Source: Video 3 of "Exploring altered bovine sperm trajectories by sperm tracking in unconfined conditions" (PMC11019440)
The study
The authors film frozen-thawed sperm from a single bull in rectangular glass capillaries 200 µm deep, track the heads with their own MATLAB routine, and compare control sperm with sperm given 0.1 nM cypermethrin, a pesticide that inhibits the phosphatase PP2B, at 10, 30 and 60 min.

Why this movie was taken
It is the control (no cypermethrin) at the 60 min time-step. Brightfield, 20X objective, no fluorescent marker; a 1 s cut of a 10 s recording made at 100 frames per second (100 frames, about 0.01 s apart). Single panel, no printed clock or scale bar. Coloured lines are head trajectories reconstructed by the software, coloured by curvilinear velocity class: blue slow (25-80 µm/s), green medium (80-150 µm/s), magenta rapid (above 150 µm/s). The same lines appear in the first and last frames, so they are an overlay and do not show where a cell is at that moment; whether they cover only this 1 s or the longer recording is not stated.

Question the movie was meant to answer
How do untreated sperm swim after 60 min when the chamber depth does not confine them, in speed, straightness and path shape?

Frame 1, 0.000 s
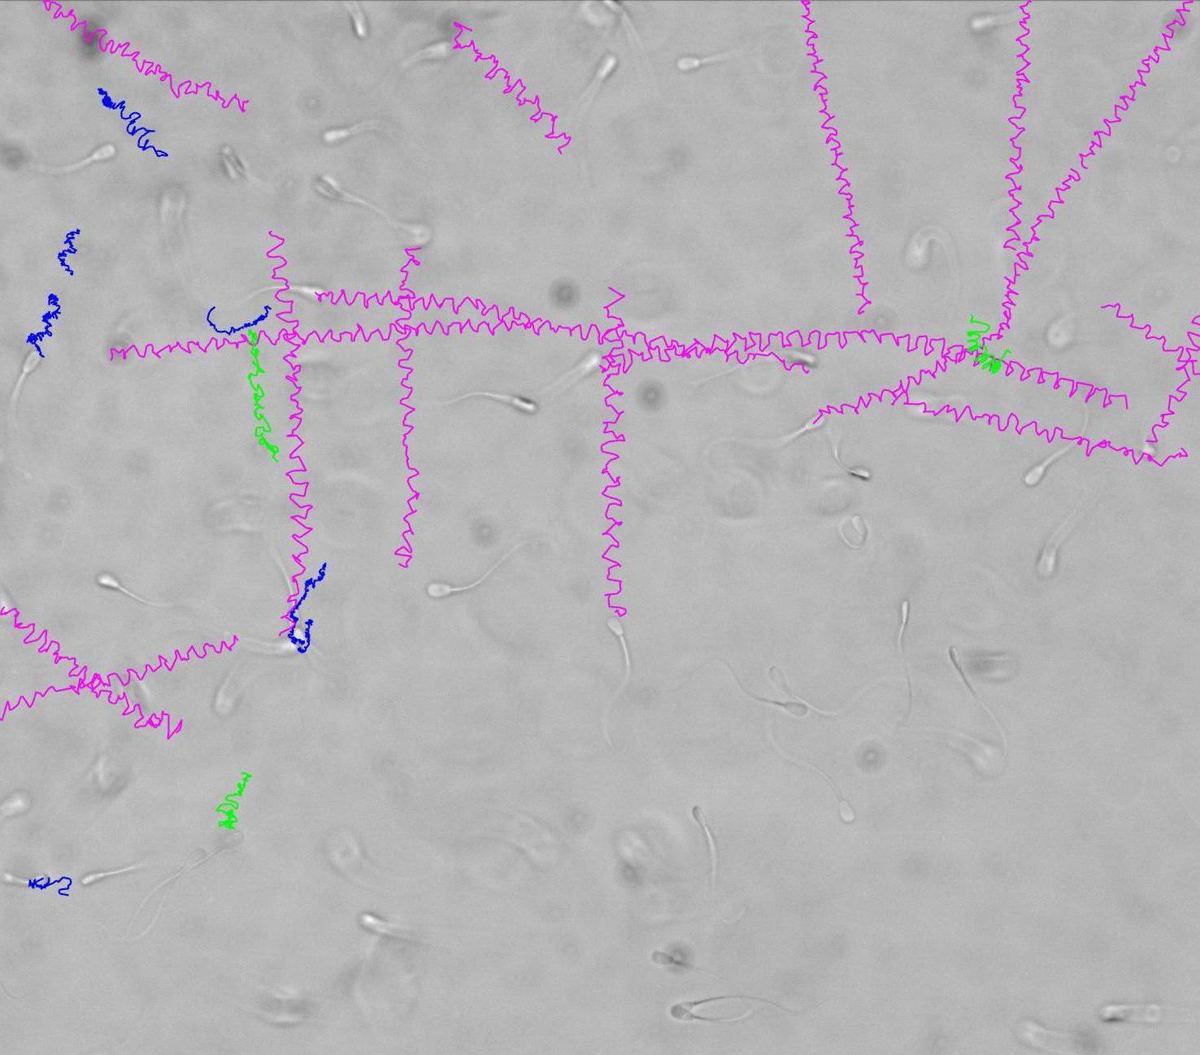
These are frozen-thawed bull sperm, each with a flat, paddle-shaped head carrying the DNA and a flagellum that drives it. In mammalian sperm generally, dynein motors slide the axoneme's microtubules to bend the tail, fuelled by midpiece mitochondria and glycolysis, while calcium and phosphorylation tune the waveform. PP2B (calcineurin), a calcium-dependent phosphatase, belongs to that control, and mouse work links it to midpiece flexibility. Here it is not inhibited, so the movie asks how well untreated cells still swim after 60 min when they are free to move and roll in depth.

The still cannot show beating, but tails caught in gentle curves suggest active flagella. Some heads present a broad face and others a narrow edge, as expected if cells roll, although fixed differences in orientation would look the same. Many cells are blurred, so the population is spread through the depth. Most reconstructed paths are in the rapid class and run nearly straight with a regular zigzag, probably the head swinging side to side with each beat. A few short, tangled paths mark slow or medium cells, and several sperm have looped or folded tails, possibly freeze-thaw damage. One sperm points its head at the end of a rapid path, tail trailing, apparently set to swim along it.

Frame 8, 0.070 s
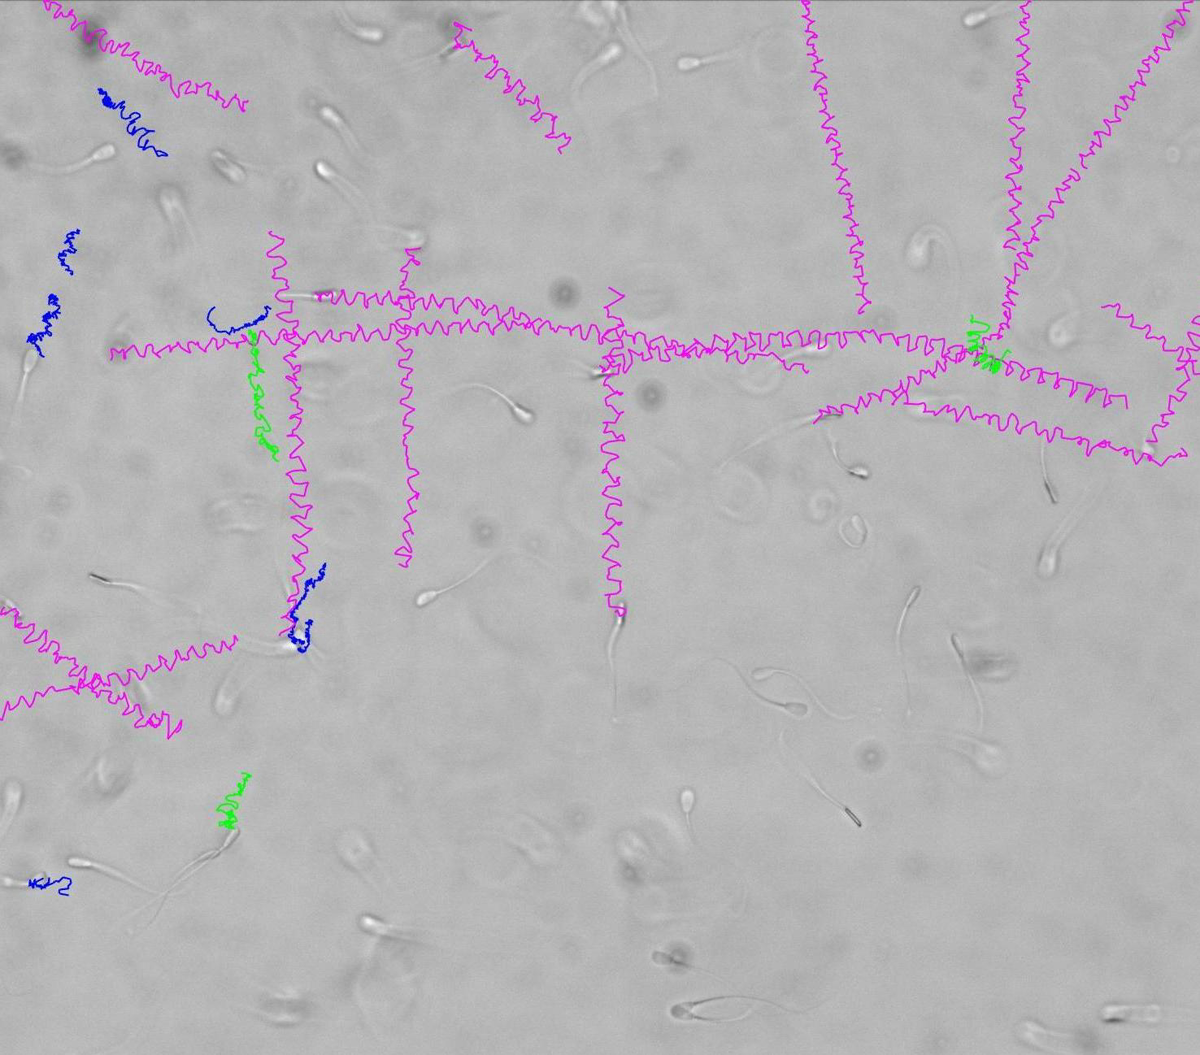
The motile sperm are rolling as they swim, turning their flat heads over several times faster than once a second. One sperm in the middle of the field shows a broad face, narrows to an edge at about 0.04 s, then shows a face again. A neighbour below it goes from face to edge to face to edge. If rotation is continuous, edge to edge is a half turn in about 0.04-0.05 s, or roughly ten turns per second, though rocking would look similar. This settles the earlier doubt: orientation changes within single cells, while sperm that stay put, including one with a looped tail, keep theirs.

Probably the flagellar wave leaves a single plane, and its torque spins the cell, averaging out beat asymmetry and keeping paths straight. The sperm at the end of a rapid path swings its head to one side, then back while advancing onto that path, supporting the head-swing explanation of the zigzag.

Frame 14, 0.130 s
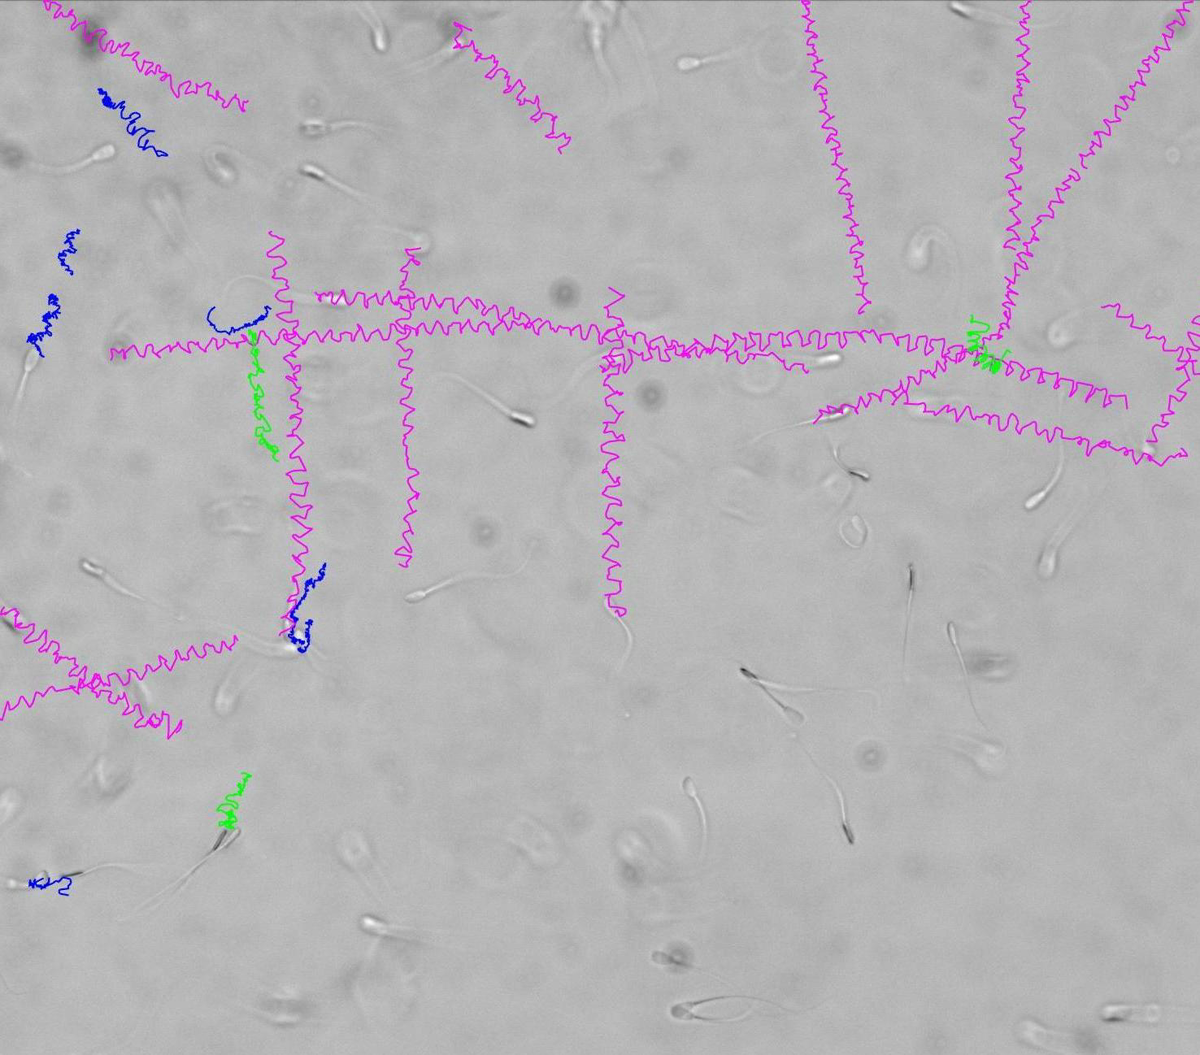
The flagella are now visibly turning bending into thrust. In the sperm at the end of a rapid path, a bend curves the tail to one side by 0.09 s. The tail is nearly straight at 0.11 s and curved the opposite way by 0.13 s. A half beat of about 0.04-0.05 s implies roughly ten beats per second, as dynein activity alternates between opposite sides of the axoneme.

Rolling continues at a similar pace. The lowest of the central sperm turns edge to face to edge in about 0.05 s, so beating and rolling may be coupled, though projecting a 3D wave onto one plane mixes the two.

Motile cells gain at most about a head length, while their heads swing sideways by comparable amounts; that explains why curvilinear paths are longer than net progress. Several sperm neither advance nor roll, including some with straight tails, so immotility is not confined to folded flagella.

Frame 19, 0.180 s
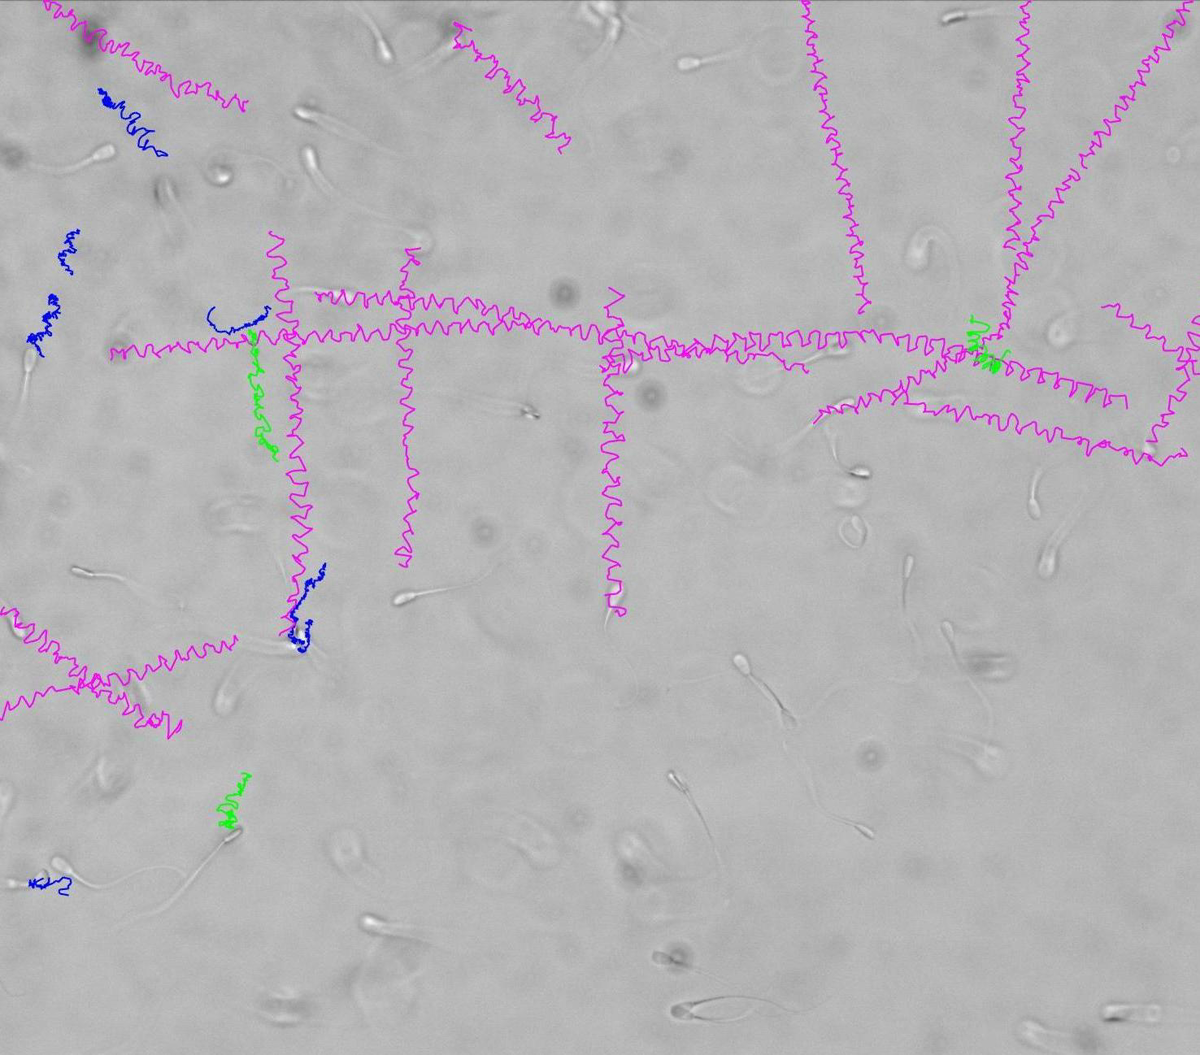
The swimming sperm are moving in three dimensions, their heads swinging in depth as well as sideways. Below the central pair, one head and its tail nearly vanish around 0.160 s, then the head is sharp again at 0.170 s. Another, left of centre, shrinks to a small spot by 0.180 s, probably pitched along the line of sight. Immotile neighbours keep their appearance, so focus drift is unlikely, although rolling also alters contrast. A helical head path, which a deep chamber permits, would look like a zigzag when projected.

The sperm at the end of the rapid path swings its head outward by 0.160 s and back by 0.180 s while advancing along the path. Its tail, curved to one side at 0.130 s, now leans the other way, which fits roughly ten beats per second. The lowest central sperm turns edge to face to edge again in 0.03-0.04 s, then shows a face, so rolling continues at a similar or slightly faster pace.

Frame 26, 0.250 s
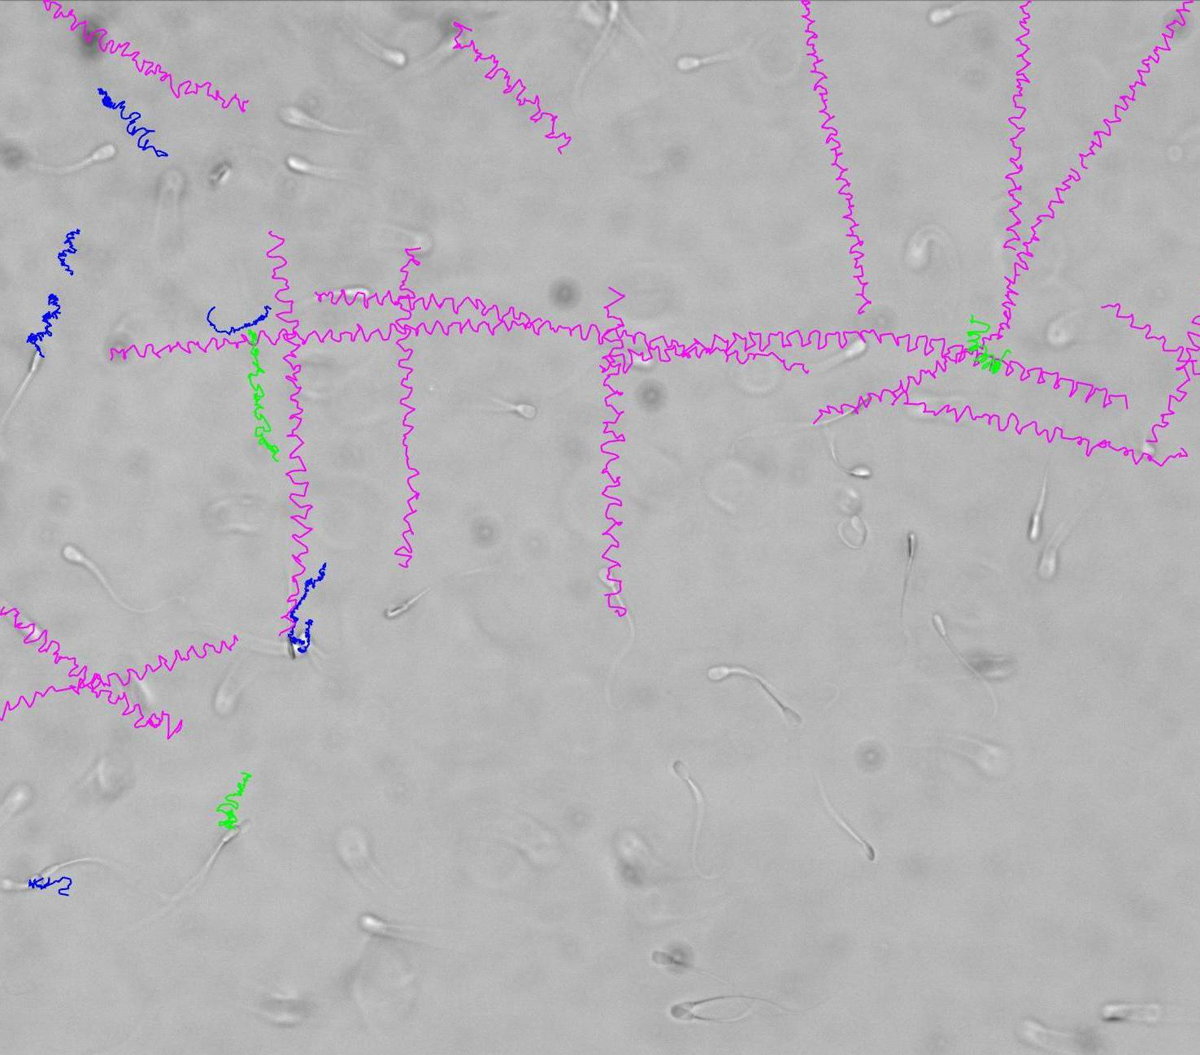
The swimming sperm keep a steady rhythm while making net progress, so roll and beat look like one continuing cycle. A sperm left of the central pair shows a dark, narrow head at 0.190 s and again at 0.240 s; one to the right of the pair does so at 0.200 and 0.250 s. The 0.05 s repeat fits the earlier half-turn estimate, but it would be a full turn if a cell's two edges look different.

The sperm on the rapid path bows its tail to one side at 0.220 s and to the other by 0.250 s while moving further along the path. The cell below the pair fades again near 0.230 s, after its earlier fade at 0.160 s, which supports recurrent movement in depth, probably helical.

The pair's upper sperm moves roughly a head length outward, tail bent. The head that shrank to a spot opens to a broad face without advancing, so changing orientation alone does not guarantee progress.

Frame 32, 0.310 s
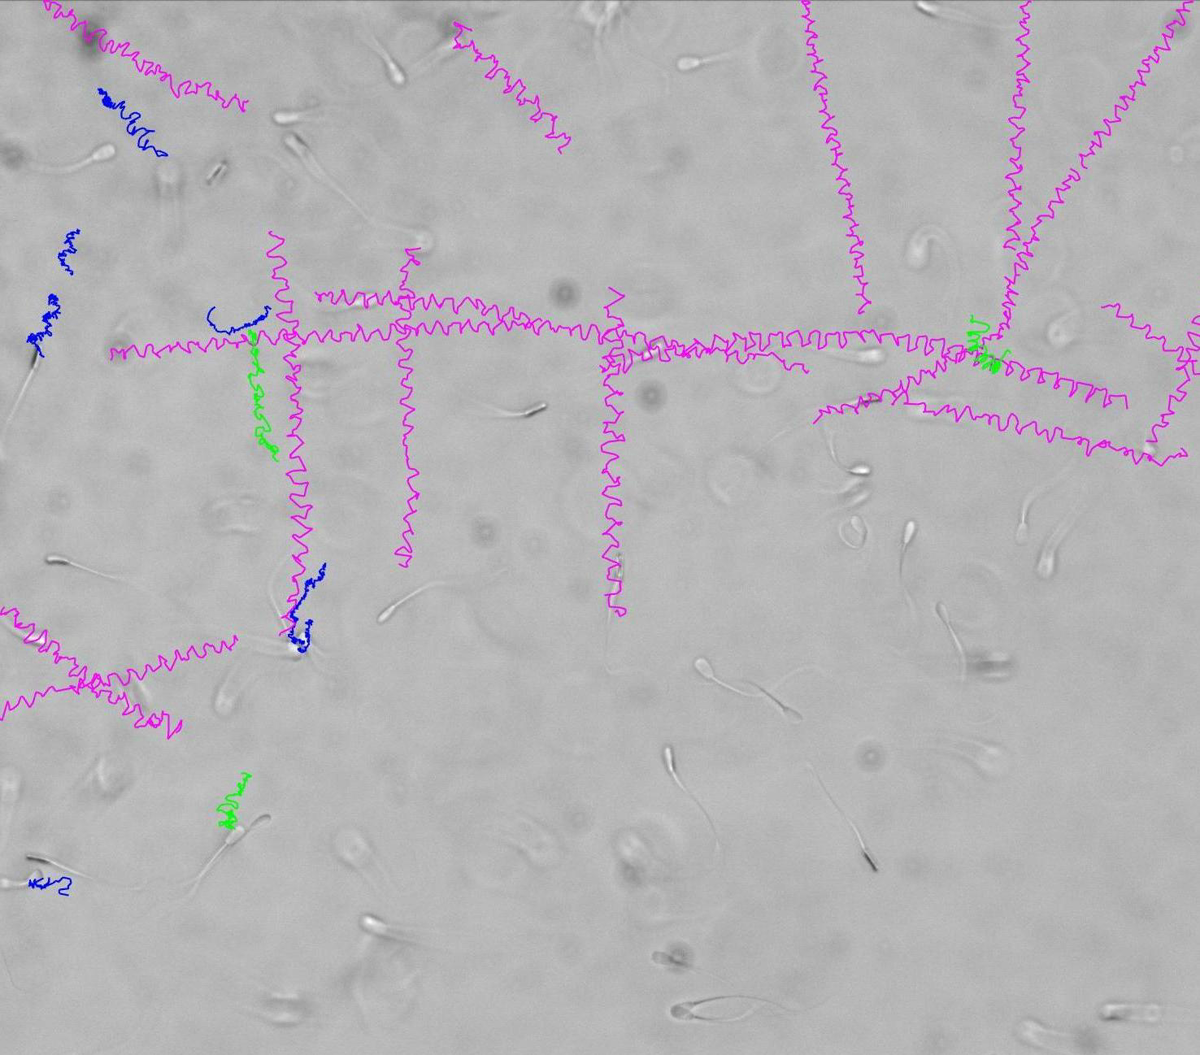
The swimming sperm complete about one more beat and roll, but forward progress differs between cells that are all moving their heads. The lowest central sperm turns from a dark edge at 0.260 s through a broad face to an edge at 0.310 s, keeping its 0.05 s rhythm. The pair's left sperm goes from a dark edge at 0.270 s to a bright narrow head at 0.290 s with no clear face between, so tilt or depth also alters contrast, and edge appearance alone cannot separate half turns from full ones.

That sperm advances over half a head length. Its oppositely pointed partner swings its head sideways and back with almost no advance, so the work of its beat is not becoming progress here, perhaps because of a weaker wave or surface contact.

The sperm on the rapid path crosses its head to the other side by 0.290-0.300 s as its tail shifts the opposite way, consistent with the sideways forces of the beat swinging the head while thrust carries the cell forward.

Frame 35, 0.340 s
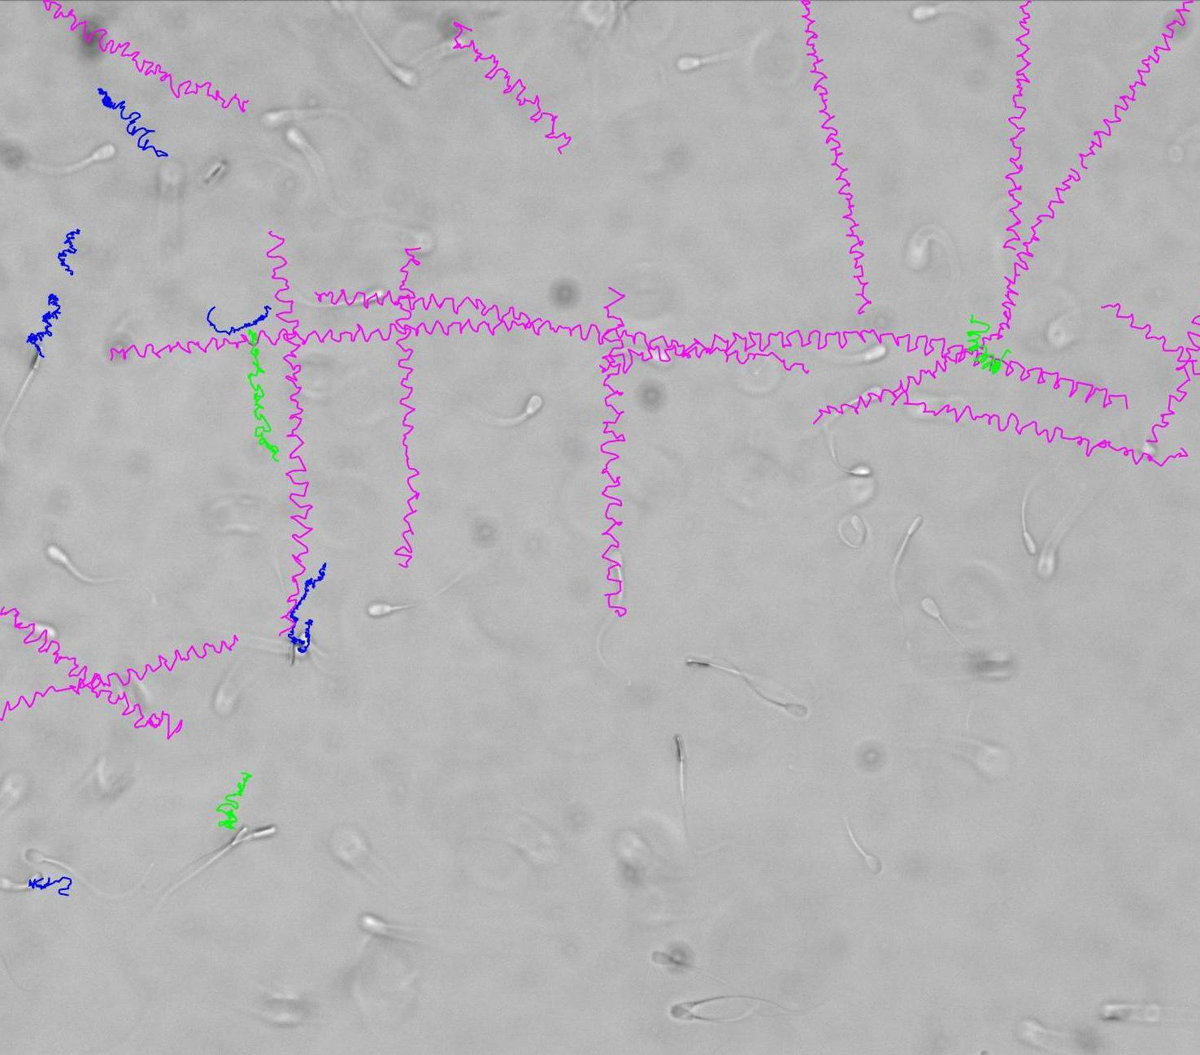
The flagella are bending out of a single plane, which is probably how the beat produces the torque that rolls each cell. A sperm left of the pair turns its head through a wide angle, and by 0.340 s part of its midtail has faded while a stretch nearer the tip stays visible, as expected if the wave carries that segment out of focus. The sperm on the rapid path shows an edge at 0.320 s, then a face, as its tail bows strongly to one side by 0.340 s.

Roll is not equally paced in every cell. A sperm just below the pair goes from dark edge to face to dark edge in 0.03 s, whereas the pair's left sperm shows dark edges 0.07 s apart (0.270 and 0.340 s). Rotation may be uneven within a cycle, or tilt may shift when the edge darkens, so the 0.05 s repeat is typical rather than fixed. The still cells, including the looped one, do not change.

